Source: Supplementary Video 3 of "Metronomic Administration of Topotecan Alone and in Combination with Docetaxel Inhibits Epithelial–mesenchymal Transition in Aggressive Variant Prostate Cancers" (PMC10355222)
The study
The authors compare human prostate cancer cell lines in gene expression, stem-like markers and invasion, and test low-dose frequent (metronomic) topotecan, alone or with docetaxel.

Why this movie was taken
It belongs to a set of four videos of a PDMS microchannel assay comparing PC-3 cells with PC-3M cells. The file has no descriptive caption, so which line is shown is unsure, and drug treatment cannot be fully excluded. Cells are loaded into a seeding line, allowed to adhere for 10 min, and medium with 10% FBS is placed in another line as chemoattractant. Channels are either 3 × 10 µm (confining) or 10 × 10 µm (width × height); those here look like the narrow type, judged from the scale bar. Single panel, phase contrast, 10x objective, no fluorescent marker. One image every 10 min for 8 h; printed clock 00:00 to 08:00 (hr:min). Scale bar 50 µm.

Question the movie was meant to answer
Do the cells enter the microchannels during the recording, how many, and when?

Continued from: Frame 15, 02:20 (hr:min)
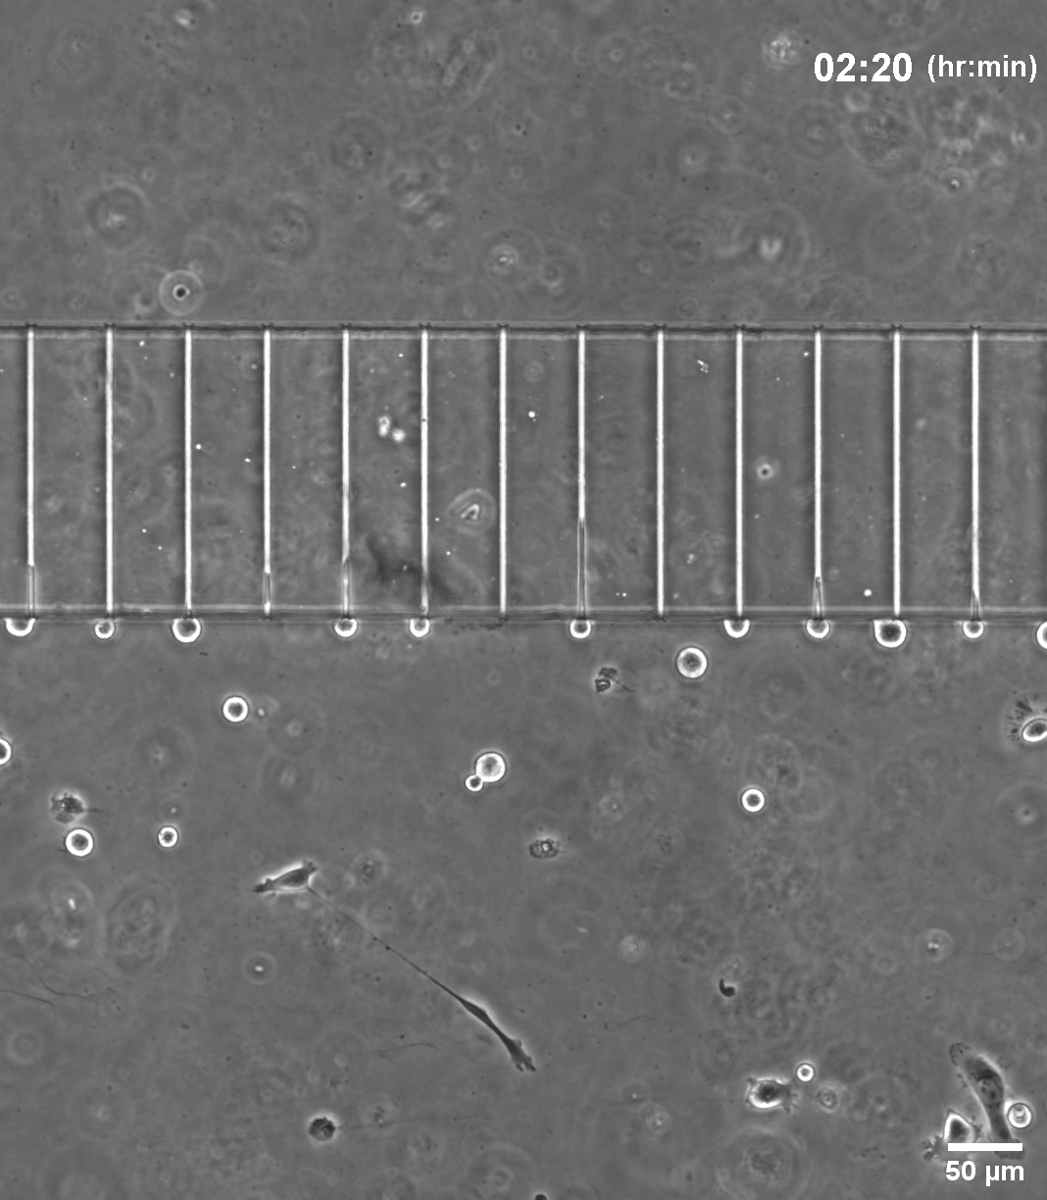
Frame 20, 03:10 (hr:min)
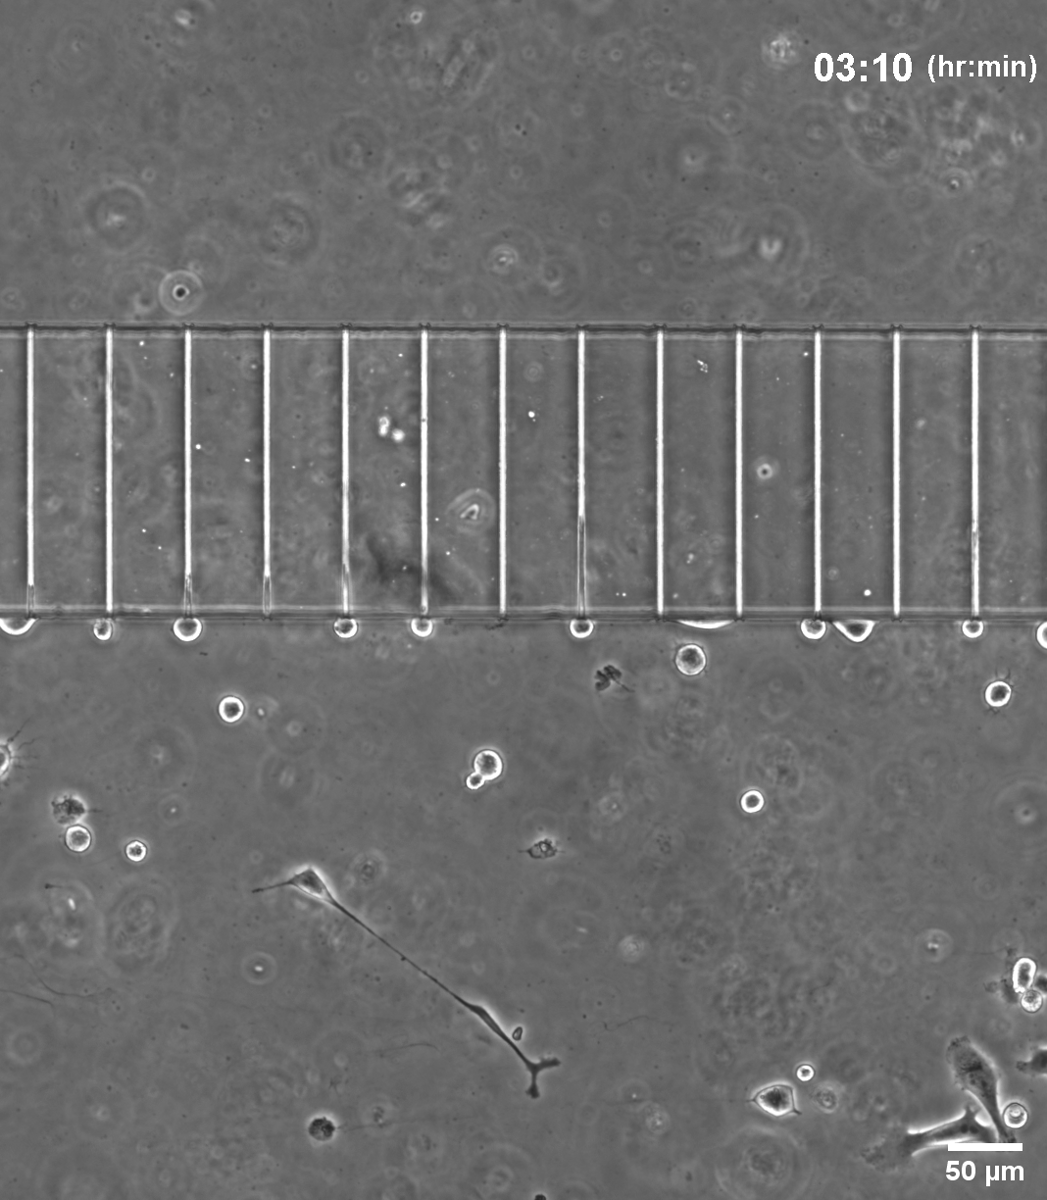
The cells are redistributing their effort: new protrusions replace those that fail, but no further whole-cell entry is visible. The thirteenth cell now leads, its front advancing from about 15–20 µm to roughly 60 µm at nearly 1 µm/min while its body stays outside. The third cell sends in a new protrusion, about 25 µm long by 03:10. In contrast, the eleventh's shrinks to about 10 µm by 02:50 and is gone by 03:00, and the first's shrinks to about 20 µm. The eighth holds near 65 µm, suggesting that protrusive force and resistance are balanced.

Two mouth cells choose the open wall. The twelfth extends a thin process sideways by 02:40 and its body follows; the tenth slides off and flattens. Contact with the wall probably favours spreading over squeezing through such a narrow gap.

The right-edge cell rounds by 02:40, ending its fan-shaped phase, whereas a cell near the lower right elongates. The long cell's outer end forks while its thread persists, making imminent breakage less likely. If that end lacks a nucleus, as its history suggests, it can still extend fronts; enucleated cells polarise and migrate on open surfaces in other work (PMC7500557).

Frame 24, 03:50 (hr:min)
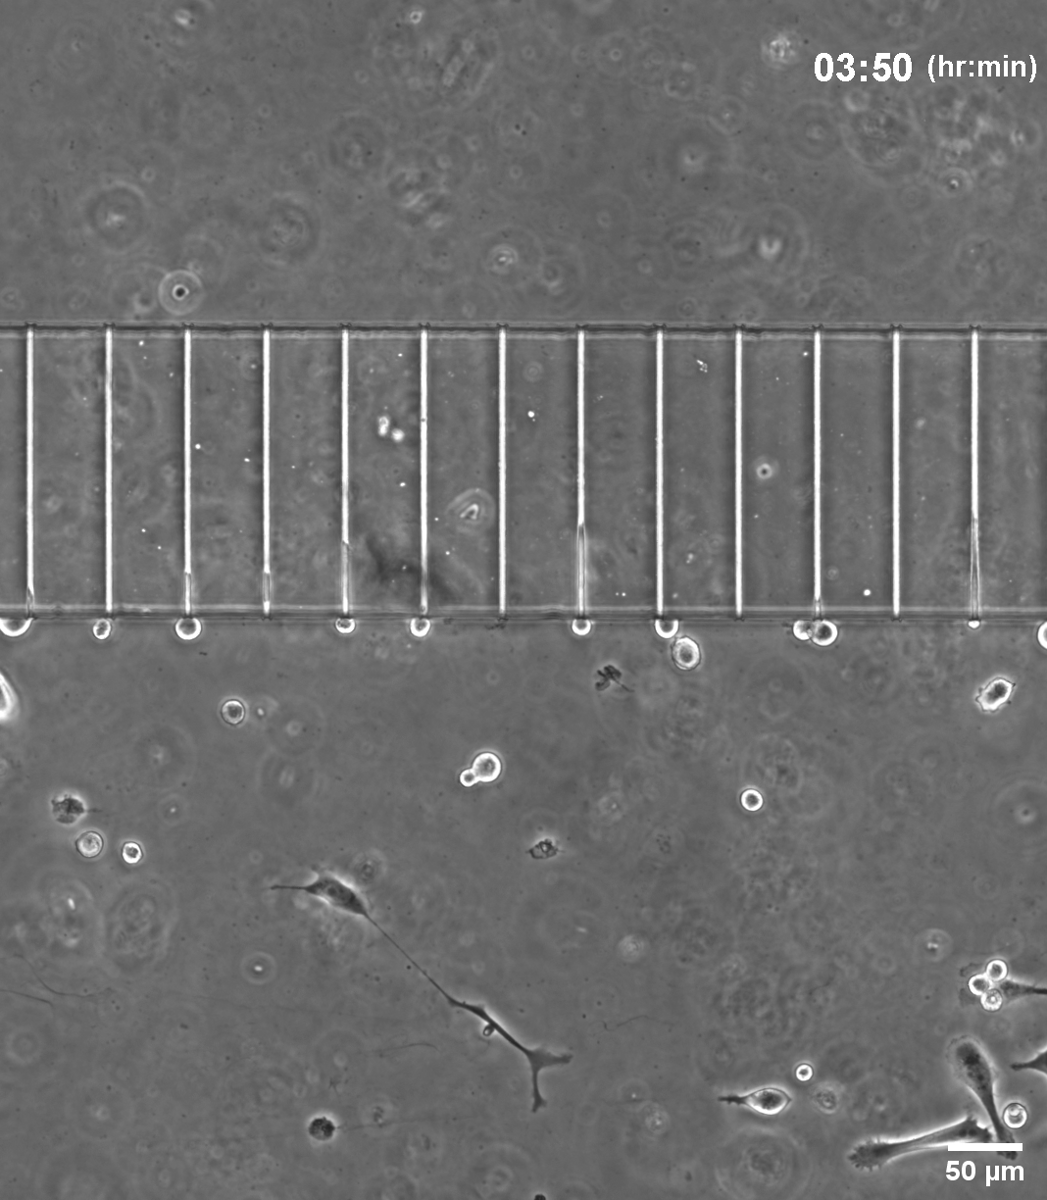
The thirteenth cell is now committing its body to the channel, the strongest candidate for entry of a larger cell so far. Its front peaks near 75 µm at 03:20 while the body outside is still round. The body then shrinks to a small cap by 03:50 as the segment inside thickens and the front slips back to about 65 µm. This fits a long reach followed by rapid body transfer, probably with the nucleus deforming through the opening, although the nucleus is not resolved and the rear is still outside. The small body in the fourth shifts inward between 03:20 and 03:50, its rear now about 8–10 µm from the mouth. The fifth cell advances from about 35 to 50 µm, mostly in one 10-min jump, as its outside body shrinks slightly; the eighth still stalls.

Wall spreading proves reversible: by 03:30 the flattened cell near the ninth mouth rounds against it. The twelfth's former occupant rounds beside the eleventh's resident, apparently displacing it sideways, and a short protrusion, owner unclear, enters there.

Near the lower right, an elongated bright cell pinches into two round bodies by 03:20–03:30, probably cytokinesis. Proliferation may therefore continue alongside migration.

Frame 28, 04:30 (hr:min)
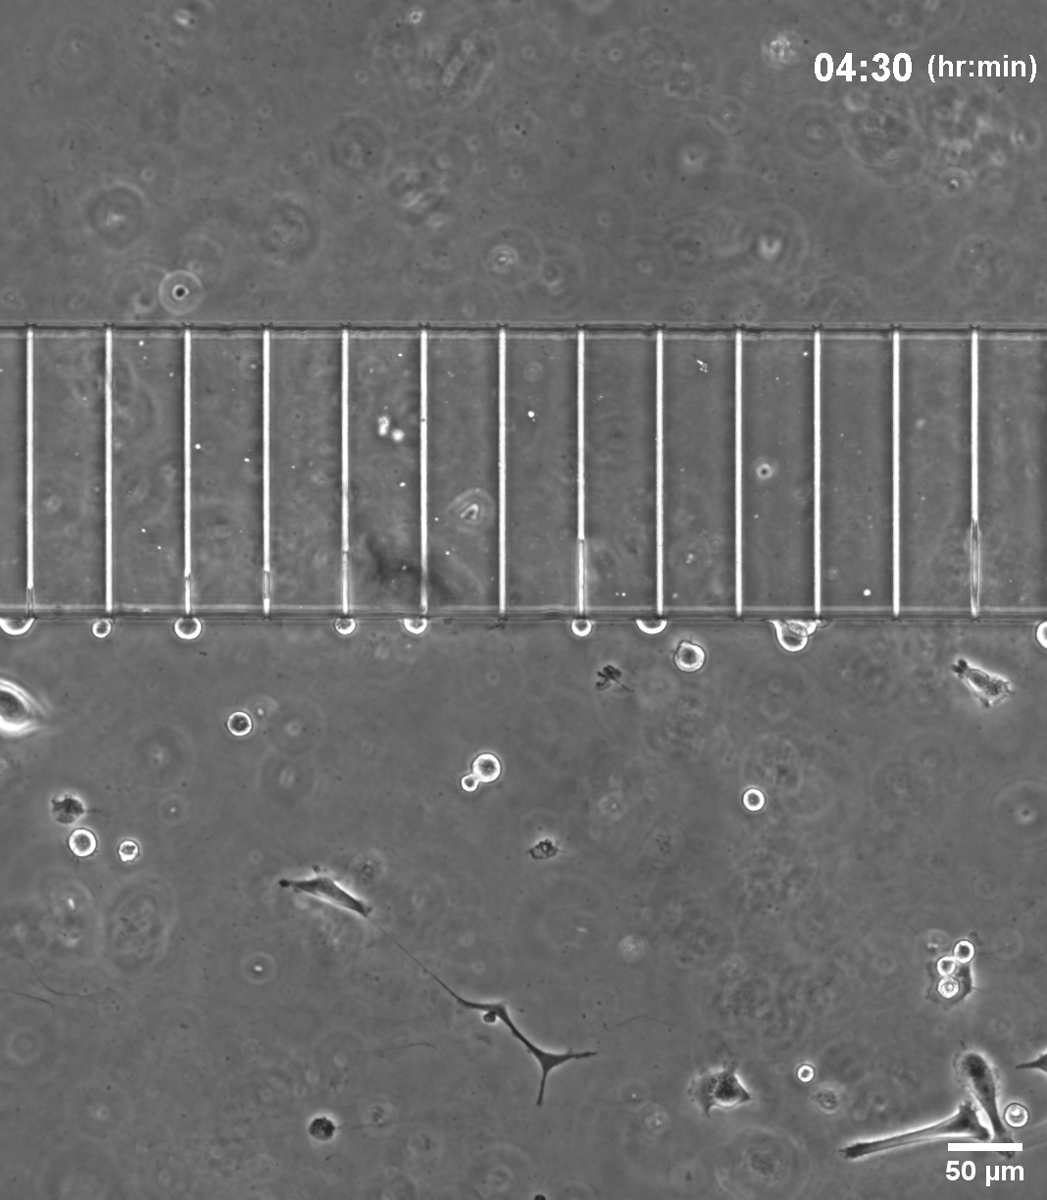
The thirteenth cell has now brought its whole body into the channel, the first convincing complete entry by anything larger than the small body in the fourth. Its last cap outside all but vanishes by 04:00, and the cell becomes a spindle-shaped swelling whose rear is about 8–10 µm inside by 04:30, its front still about 65 µm deep. Rear contraction probably pushed the nucleus through, although it is not resolved. The front gains nothing for 30 min, so entry and onward migration look like separate steps; the cell may be reorganising its adhesions and polarity.

Other protrusions lose ground: the eighth's retreats from about 60 to 50 µm, the fifth's from about 50 to 42 µm, and the short one in the eleventh disappears as the two cells there crowd together and shift along the wall.

In the seeding area, the upper-right cell respreads and elongates obliquely toward the channels. A spread cell at lower right retracts its tail and moves about 25 µm, carrying three attached round cells. The long thread thins sharply beside the nucleated upper body, so separation now seems more likely than I judged. That would probably free a piece of cytoplasm without a nucleus.

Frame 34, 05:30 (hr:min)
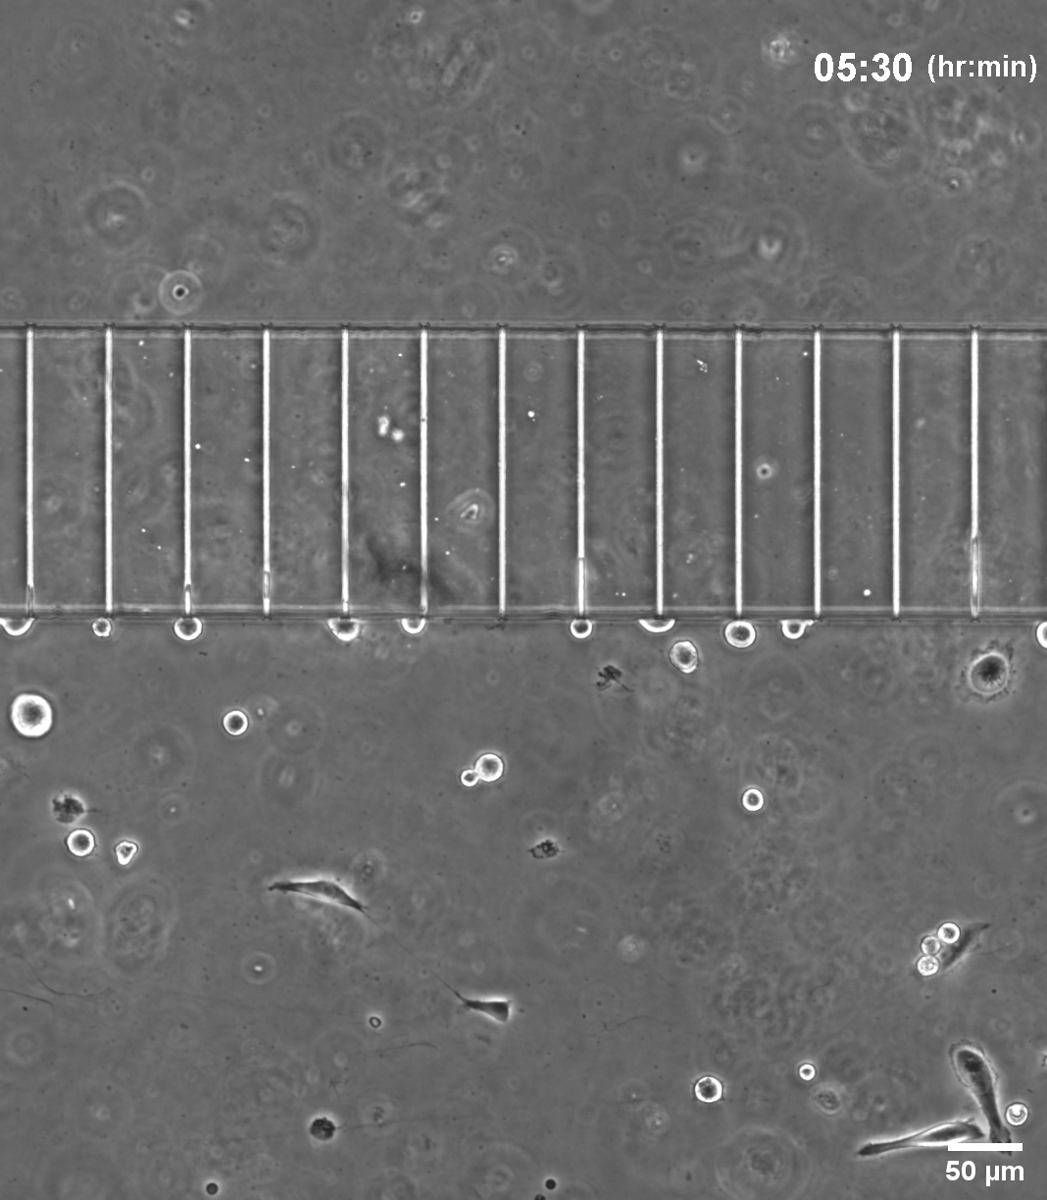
The channel-bound cells are mostly losing ground, and no new entry follows the thirteenth's and the small body in the fourth. The thirteenth stays wholly inside, but its front slips from about 65 to 55 µm, so getting the body in has not led to sustained migration toward serum. The eighth's protrusion shortens from about 50 to 40 µm, and the fifth's nearly vanishes as its outside body enlarges. This again fits retraction returning cytoplasm to a body that never passed the opening.

The crowded pair at the eleventh mouth separates by 04:40, and one cell shifts to the tenth opening, where it stays round without visible entry.

In the seeding area, the upper-right cell loses its elongated shape by 05:00, then spreads radially with ruffled edges, so its earlier polarity was unstable. A lower spread cell and a large left-edge cell round up; contraction or mitosis could explain either. The long thread is now extremely faint but still spans most or all of the gap, while the lower body retracts its forked front into a compact wedge. That body contracts without a visible nucleus, so its cytoskeleton still works.

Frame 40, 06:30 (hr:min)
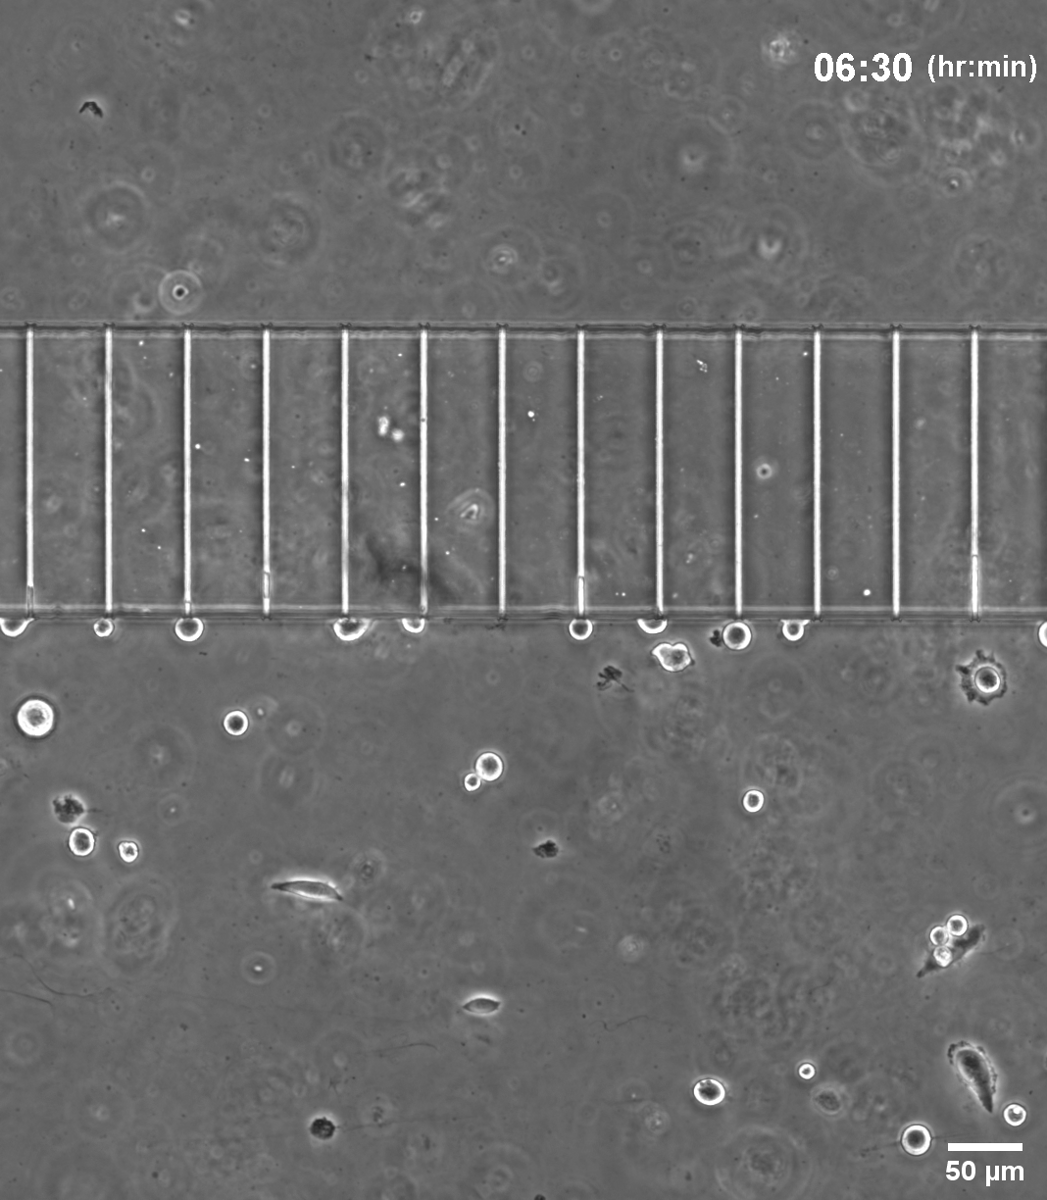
The cells are contracting more widely, both in the channels and in the open seeding area, and no new whole-cell entry is visible. The thirteenth remains the only larger entrant, but its front slips back from about 55 to 43 µm and its rear also slides several micrometres back to the mouth. It is both shortening and losing position, which suggests weak adhesion along the walls. The eighth's protrusion falls from about 40 to 28 µm and the third's also shrinks, while the first's and the small body in the fourth hardly change.

In the seeding area, the thread of the long cell fades out and is gone by 06:10, and its two ends become shorter spindles. The lower one is probably a fragment without a nucleus. The elongated lower-right cell swells at one end by 05:50 and rounds up by 06:10, probably by rear retraction, though mitosis is possible. The upper-right cell pulls inward, leaving a spiky margin. High actomyosin tension or failing adhesion could explain this; declining culture conditions or drug stress cannot be excluded.

Activity persists: the cell near the ninth mouth becomes lobed, and the cell carrying three round cells extends a new process.

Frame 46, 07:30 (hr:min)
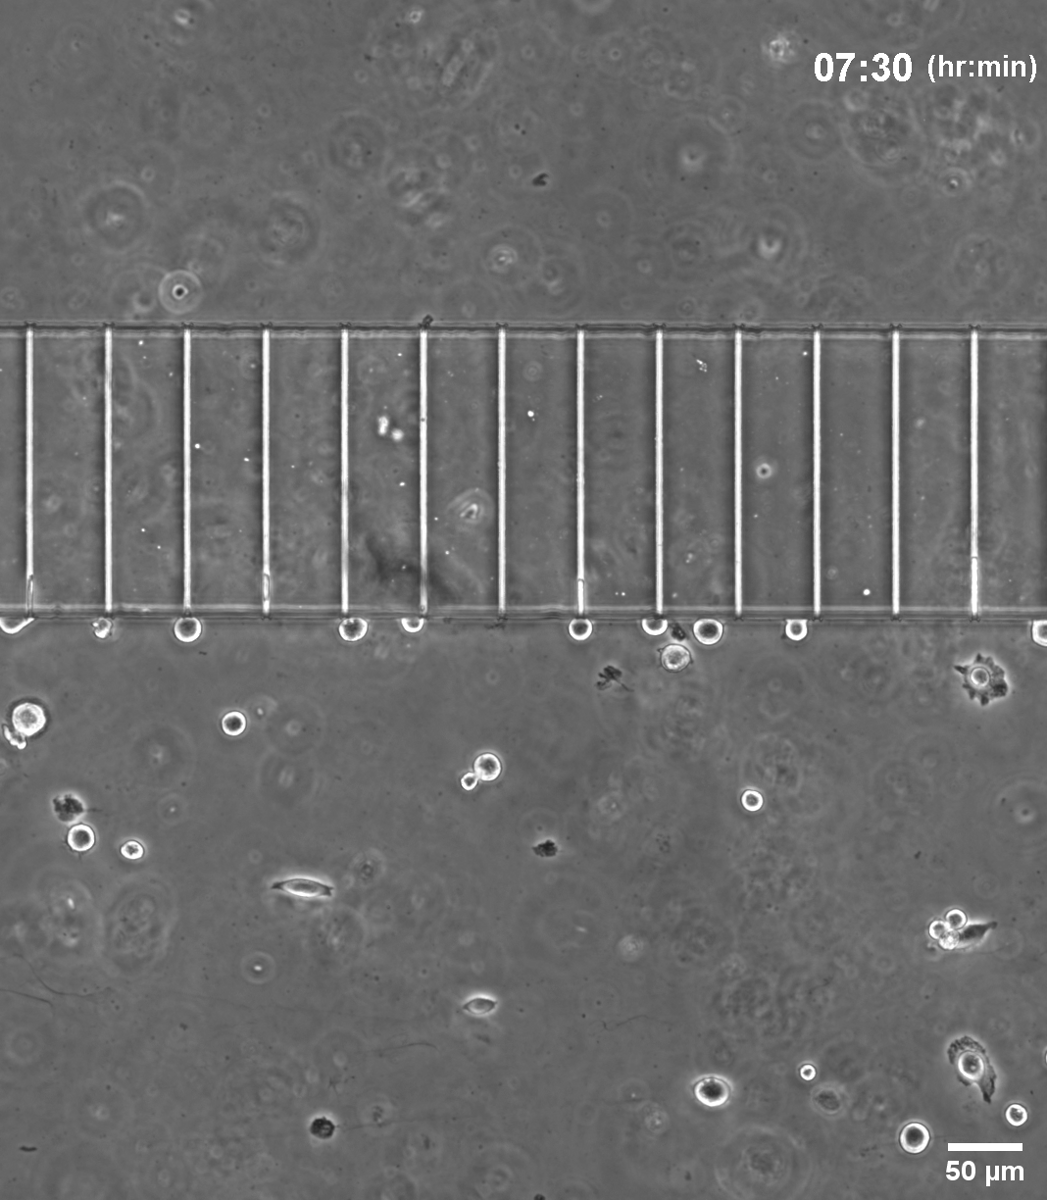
The cells keep pulling inward, and the channel population has nearly stalled: no new whole-cell entry is visible. The thirteenth cell, still the only larger entrant, halts its retreat at about 43 µm, so its contraction may now be balanced by wall adhesion and friction. The first cell slowly regains ground, from about 22 to 30 µm, showing that some protrusive drive survives; the small body in the fourth and the eighth's protrusion barely change, and the third's short protrusion nearly disappears.

At the wall, the fifth and eleventh cells become rounder, and the tenth's occupant slides steadily about 20 µm toward the ninth, consistent with weak adhesion. The lobed cell beside it rounds up by 07:30.

In the seeding area, the lower-right spread cell gathers its body into a bright centre, leaving a thin, ragged fringe and tail. The cell carrying three round cells loses one process by 06:40–06:50, then extends another on its opposite side, so polarity can still reverse. The second mouth's body turns granular. A small, shape-changing body touches the large left-edge cell at about 07:10, and that cell then shrinks slightly and becomes roughened, possibly blebbing or early death; contact and change need not be causally linked.

